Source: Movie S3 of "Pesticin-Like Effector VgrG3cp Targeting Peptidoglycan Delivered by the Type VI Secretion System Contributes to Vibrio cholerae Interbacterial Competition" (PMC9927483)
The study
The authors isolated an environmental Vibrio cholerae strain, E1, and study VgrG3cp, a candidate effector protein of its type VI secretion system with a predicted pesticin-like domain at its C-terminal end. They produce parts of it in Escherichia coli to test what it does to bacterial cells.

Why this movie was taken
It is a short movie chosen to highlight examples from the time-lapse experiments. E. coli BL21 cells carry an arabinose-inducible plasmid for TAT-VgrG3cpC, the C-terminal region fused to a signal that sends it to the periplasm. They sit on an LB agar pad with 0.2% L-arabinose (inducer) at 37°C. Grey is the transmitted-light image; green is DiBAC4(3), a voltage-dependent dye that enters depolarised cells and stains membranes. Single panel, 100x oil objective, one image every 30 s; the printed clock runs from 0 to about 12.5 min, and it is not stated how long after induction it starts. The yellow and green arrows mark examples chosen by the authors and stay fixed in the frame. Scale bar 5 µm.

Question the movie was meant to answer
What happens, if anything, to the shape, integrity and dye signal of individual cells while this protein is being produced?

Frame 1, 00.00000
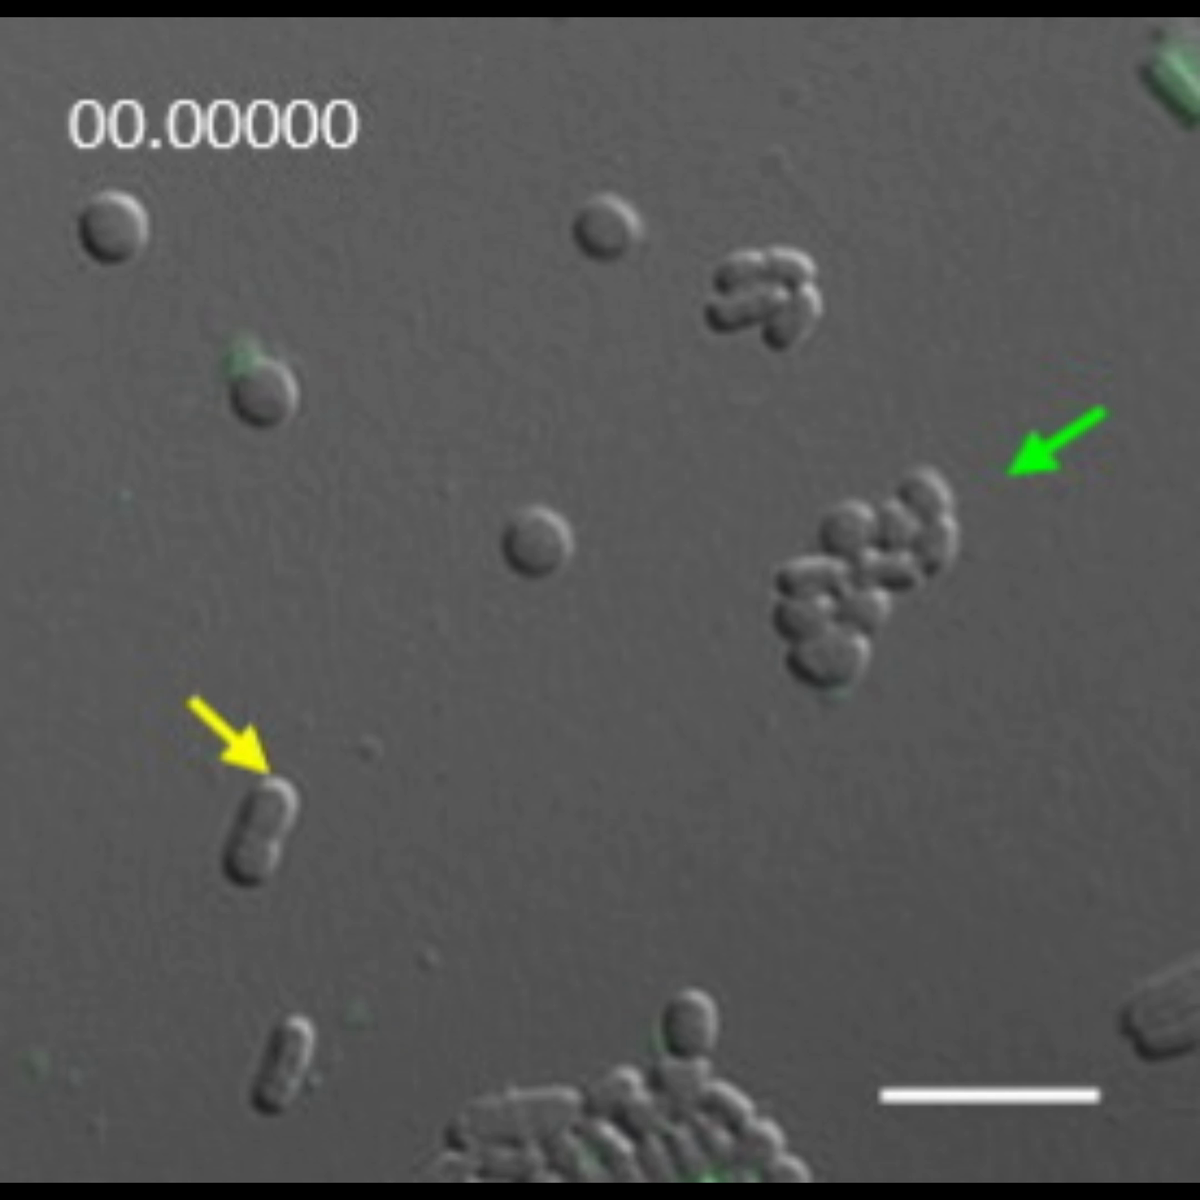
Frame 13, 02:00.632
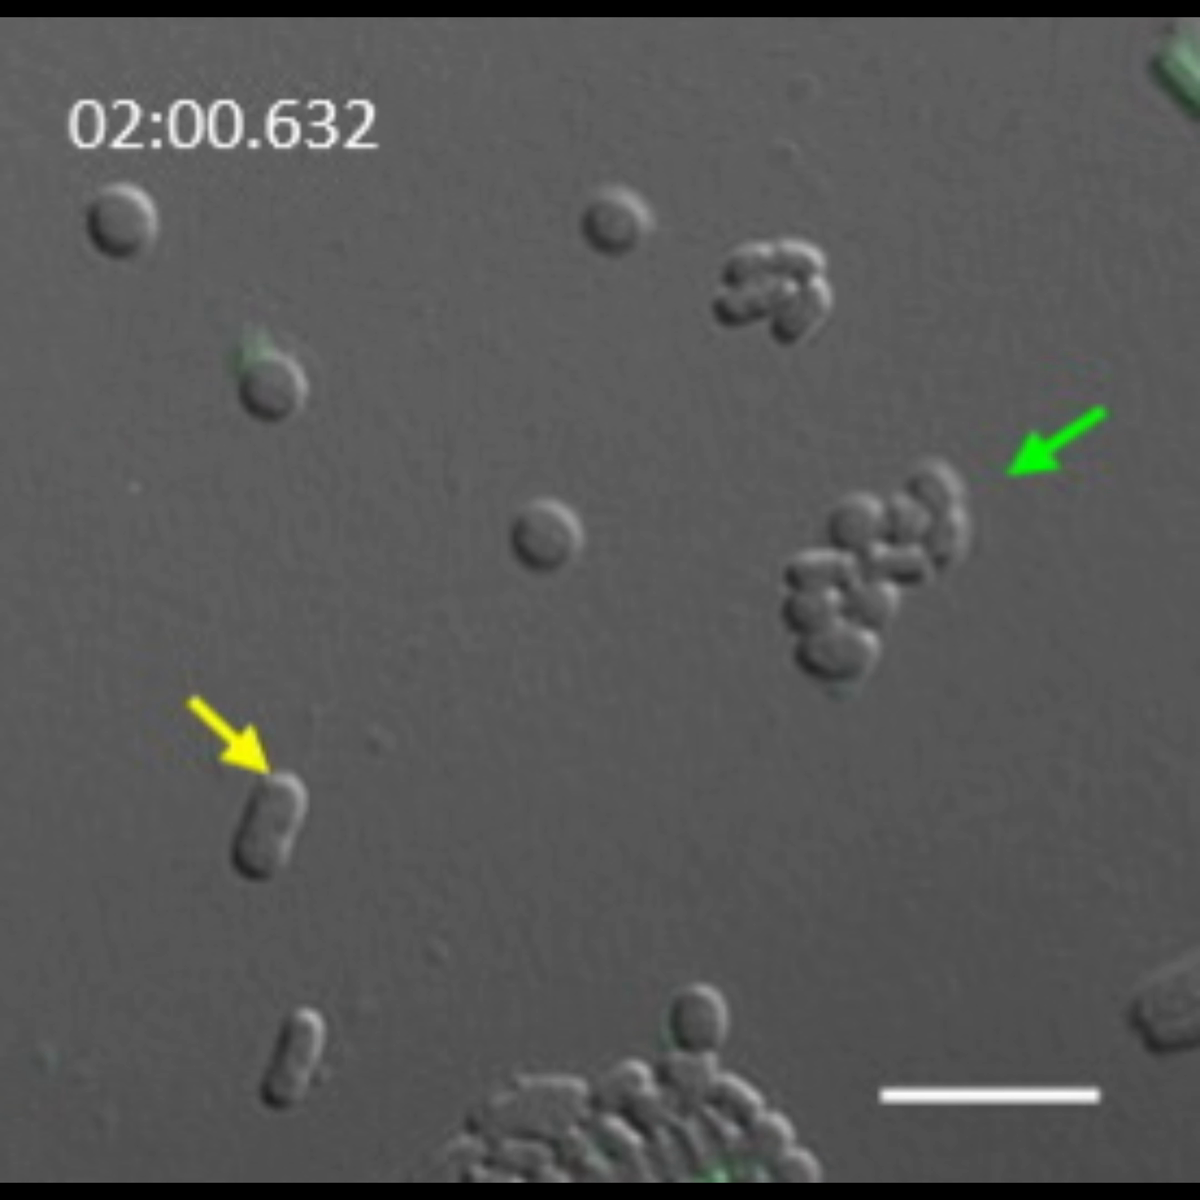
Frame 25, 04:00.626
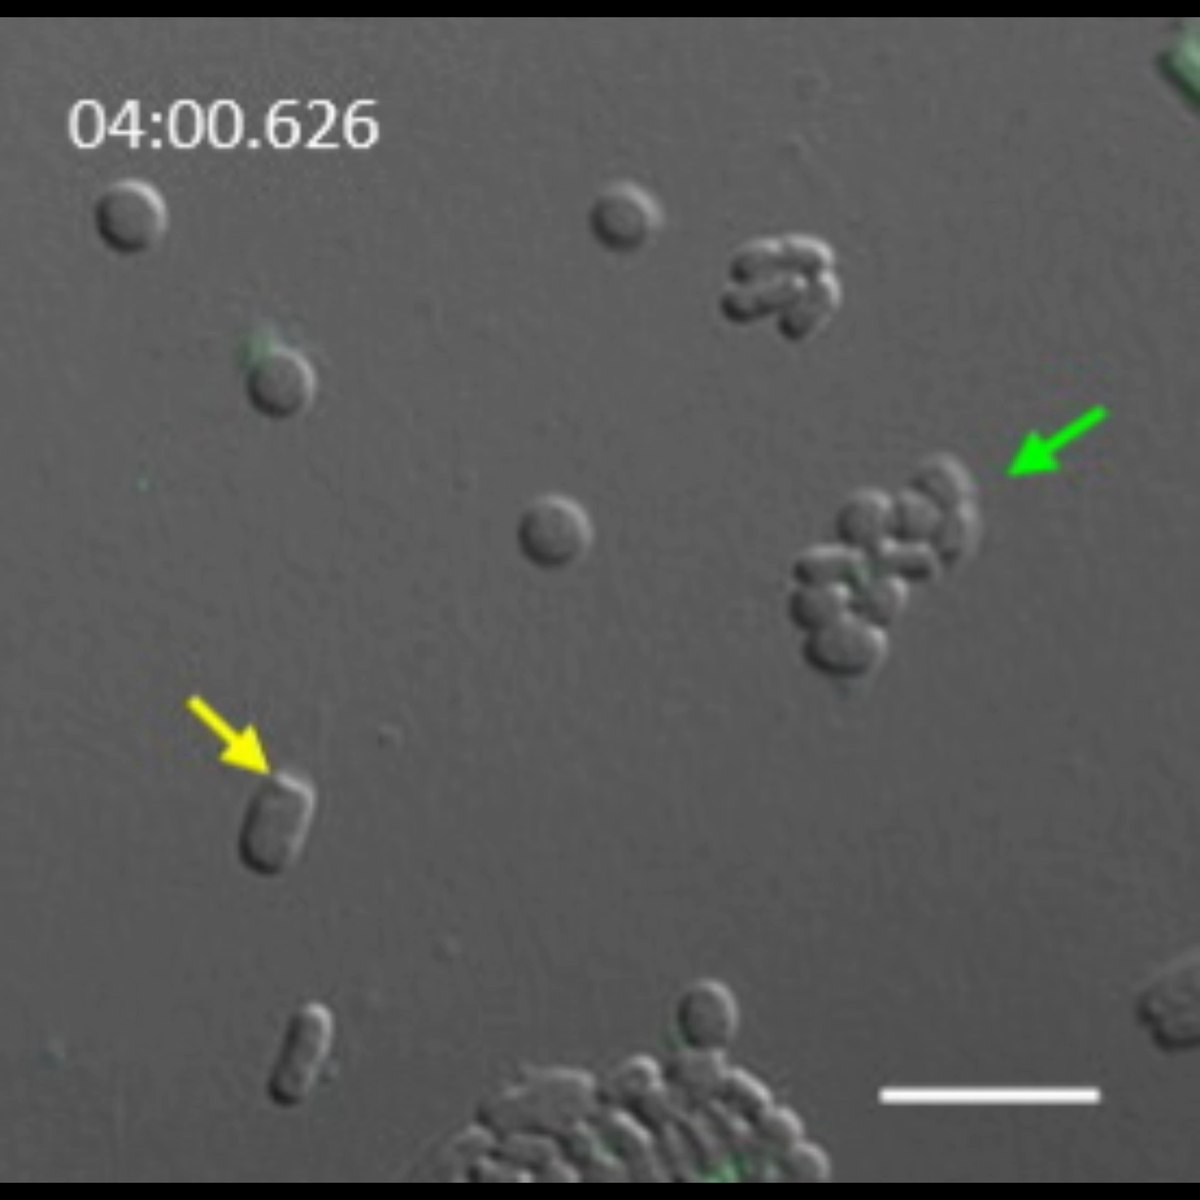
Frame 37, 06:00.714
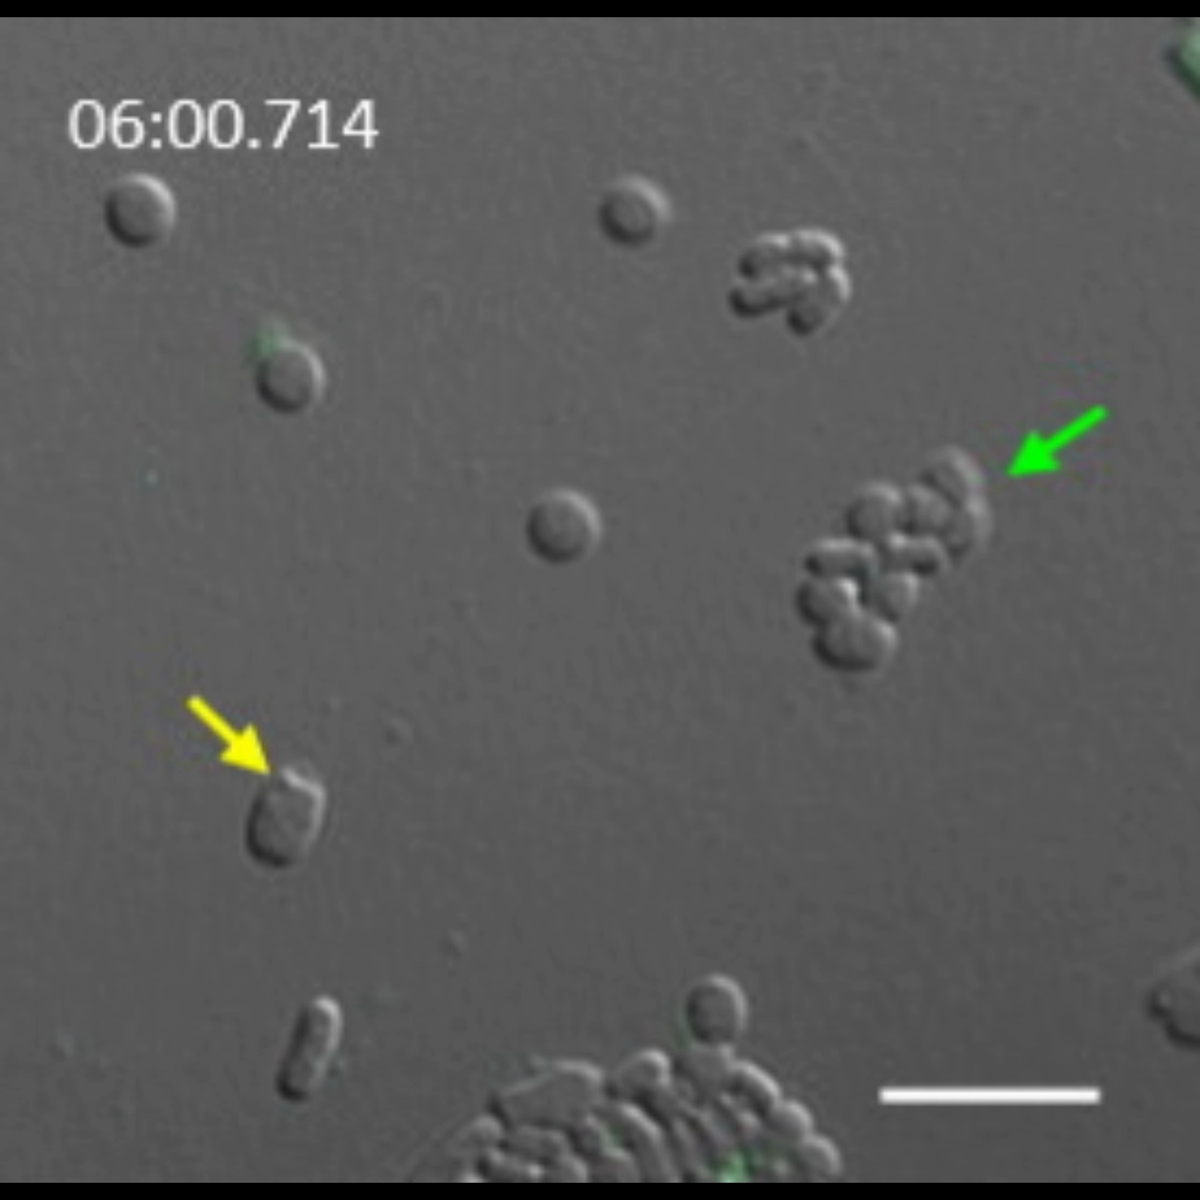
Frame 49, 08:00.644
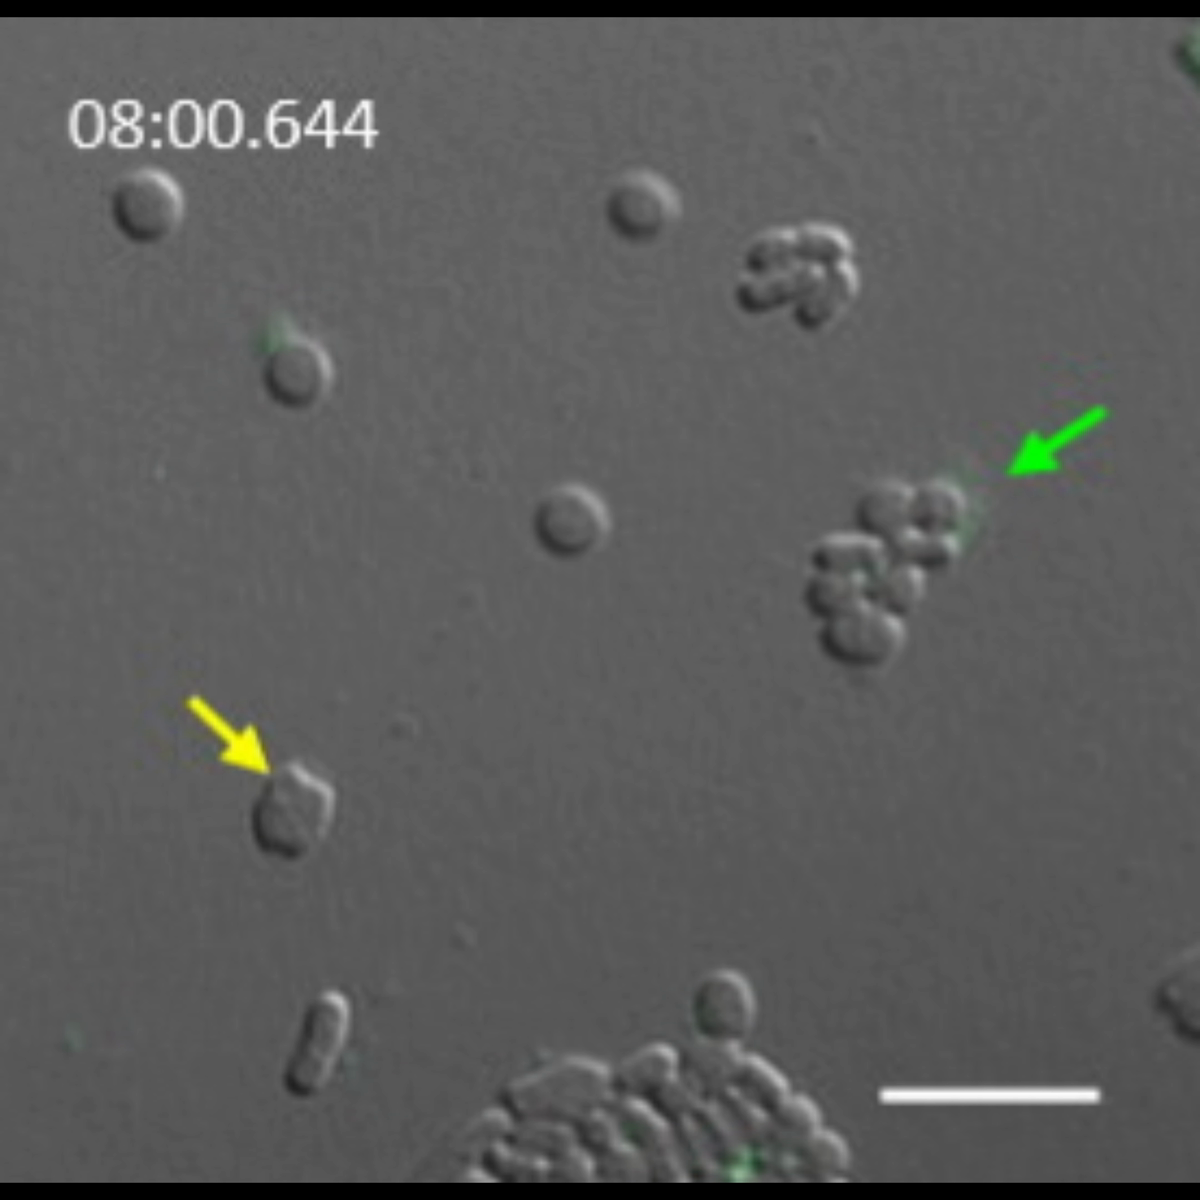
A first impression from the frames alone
Loss of optical relief over minutes, rather than rounding, precedes lysis. Seen: the pair becomes steadily paler while its free edge moves outward. It is palest at 07:00 and gone at 07:30, without staining in the last image before collapse. The yellow-arrow cell changes shape far more but keeps strong relief and survives, as do the isolated spheres. Established: DIC relief falls as a cell's refractive index approaches that of its surroundings. Inference: the pair may dilute or leak cytoplasm through a slow route that keeps the membrane potential, whereas rounding cells redistribute their contents without dilution. Falling relief could then predict lysis before DiBAC4(3) does. The sample is one pair.

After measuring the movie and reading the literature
Fading rim before bursting is mostly edge softening
In one pair of joined bacteria making a wall-cutting toxin, the rim looks paler before bursting, but the edge mainly becomes softer and wider with little measurable loss of total optical signal, and three of four measured bursts in the companion movie show no such fading.

Three tests that would settle the cause, a z-stack, quantitative phase and a cytoplasmic marker, do not exist for this movie. The sample is one pair, and the two lobes vanish together, so it may be one constricted cell.

The pair does become paler. After drift removal and leaving out a change that dims every object between 0 and 0.5 min, its rim relief is 0.91 and 0.82 at 3.5 min, 0.87 and 0.85 at 6.5, 0.78 and 0.72 at 7.0, and gone at 7.5. Four of four isolated spheres stay at 0.95-1.13. The fall is not steady: there is a plateau and a drop in the last image. Dye in the pair is zero until collapse, within 30 s sampling.

The proposed loss of density is not supported. DIC shows the slope of optical thickness. As the peak falls, the rim widens 18-28% and its outer edge advances 3.5-6.7 px. The signal summed across the rim, the full optical step, is 0.97-0.98 at 6.5 min, 0.90-0.94 at 7.0 and 0.25-0.36 after bursting. Thus the method sees a real loss when it happens. Scatter near 12% leaves room for mild dilution or a small leak.

Swelling is my preferred cause, at about even odds. Defocus is a serious rival: artificial blur of the baseline image reproduces the upper lobe almost exactly, and that lobe's outward shift exceeds the spheres' by only about 1 px. The lower lobe moves 4.2 px, which blur does not give, and the adjacent rod keeps its relief. Against simple swelling, another cluster's edge advanced 2.8 px without fading. Whole-cluster phase dipped to 0.88-0.91 at 3.5-5 min, then recovered to 0.98-0.99; it drifts too much in controls to decide.

In Movie S2, with the same toxin, one of four measured bursts faded, by about 20%; three did not (1.03, 1.08, 0.97 of controls). Two unmeasured ones at the field edge kept bright rims by eye. These boxes could miss a 10% change. A partly pale cell in S3 survived. Fading is therefore neither general in these bursts nor shown to predict them. Relief in mutant cells was not measured.

The paper reports that cells keep enlarging until potential is lost and they burst, and plots area in Fig 2D; I found no mention of relief. Related single-cell lysis work was seen only as search openings. What is left is a small descriptive detail on one pair.

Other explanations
(1) Lifting out of focus, raised to about 30%: reproduces the upper lobe almost fully. Against: lower-lobe displacement; the adjacent rod's dark relief is unchanged (-41 to -42). No z-stack, so not excluded.
(2) Slow leak that keeps membrane potential (reader's idea), about 8%. For: relief falls without dye; whole-cluster phase dips to 0.88-0.91 at 3.5-5 min. Against: it returns to 0.98-0.99 at 6-6.5, is 0.92 at 7.0 and 0.74 after bursting; rim integral is nearly kept. That cluster measure drifts 10-40% in controls, so it cannot decide.
(3) Dilution by water entry as the main cause, about 10%: part of swelling and not separable here.
(4) Display, drift or bleaching, about 2% for the change relative to spheres; it, or focus, explains the 0-0.5 min step.
Paling as predictor of lysis: not supported, 1 of 4 measured S2 bursts fade. A broad pale cell in the S3 bottom colony survives 12.5 min, but it is only partly as pale as the pair (one site 26-37, another 39-57, versus 27), so it is weak counter-evidence.

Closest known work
Nearest paper opened: PMC9927483 (source, by passages). Same: these cells enlarge before they burst. Left as new: only the description of a softened, paler rim in one pair and a larger drop in the last image before bursting.
Not opened, search openings only: PMC8372035 (beta-lactam lysis in hundreds of single cells, with mechanical model; antibiotic instead of toxin); PMC11612287 (complement killing of E. coli with overall swelling, by AFM); PMC4401780 (V. cholerae spheres surviving wall loss). I cannot say whether PMC8372035 reports contrast loss. Six searches, so absence in print is weakly tested.

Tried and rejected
First S2 tracking lost its targets; replaced by global registration. Line-integrated phase: too drift-prone; the arrow corrupts the yellow cell and sphere s1 drifts up to 1.8. Green readings in a wider ghost region rise slightly before bursting (0.42-0.86 at 5.5-7.0 min; p99 14.6 vs 11.5) but the arrow enters that box, so a faint early signal there cannot be excluded. Single-angle rays on other cluster cells hit neighbours. S2 display changes between frames and has a time gap near frame 187; the normalised box for event 11 ranges 0.92-1.20, so it could miss small fading. S2 bursts near frames 162, 177 and 187 were not measured.

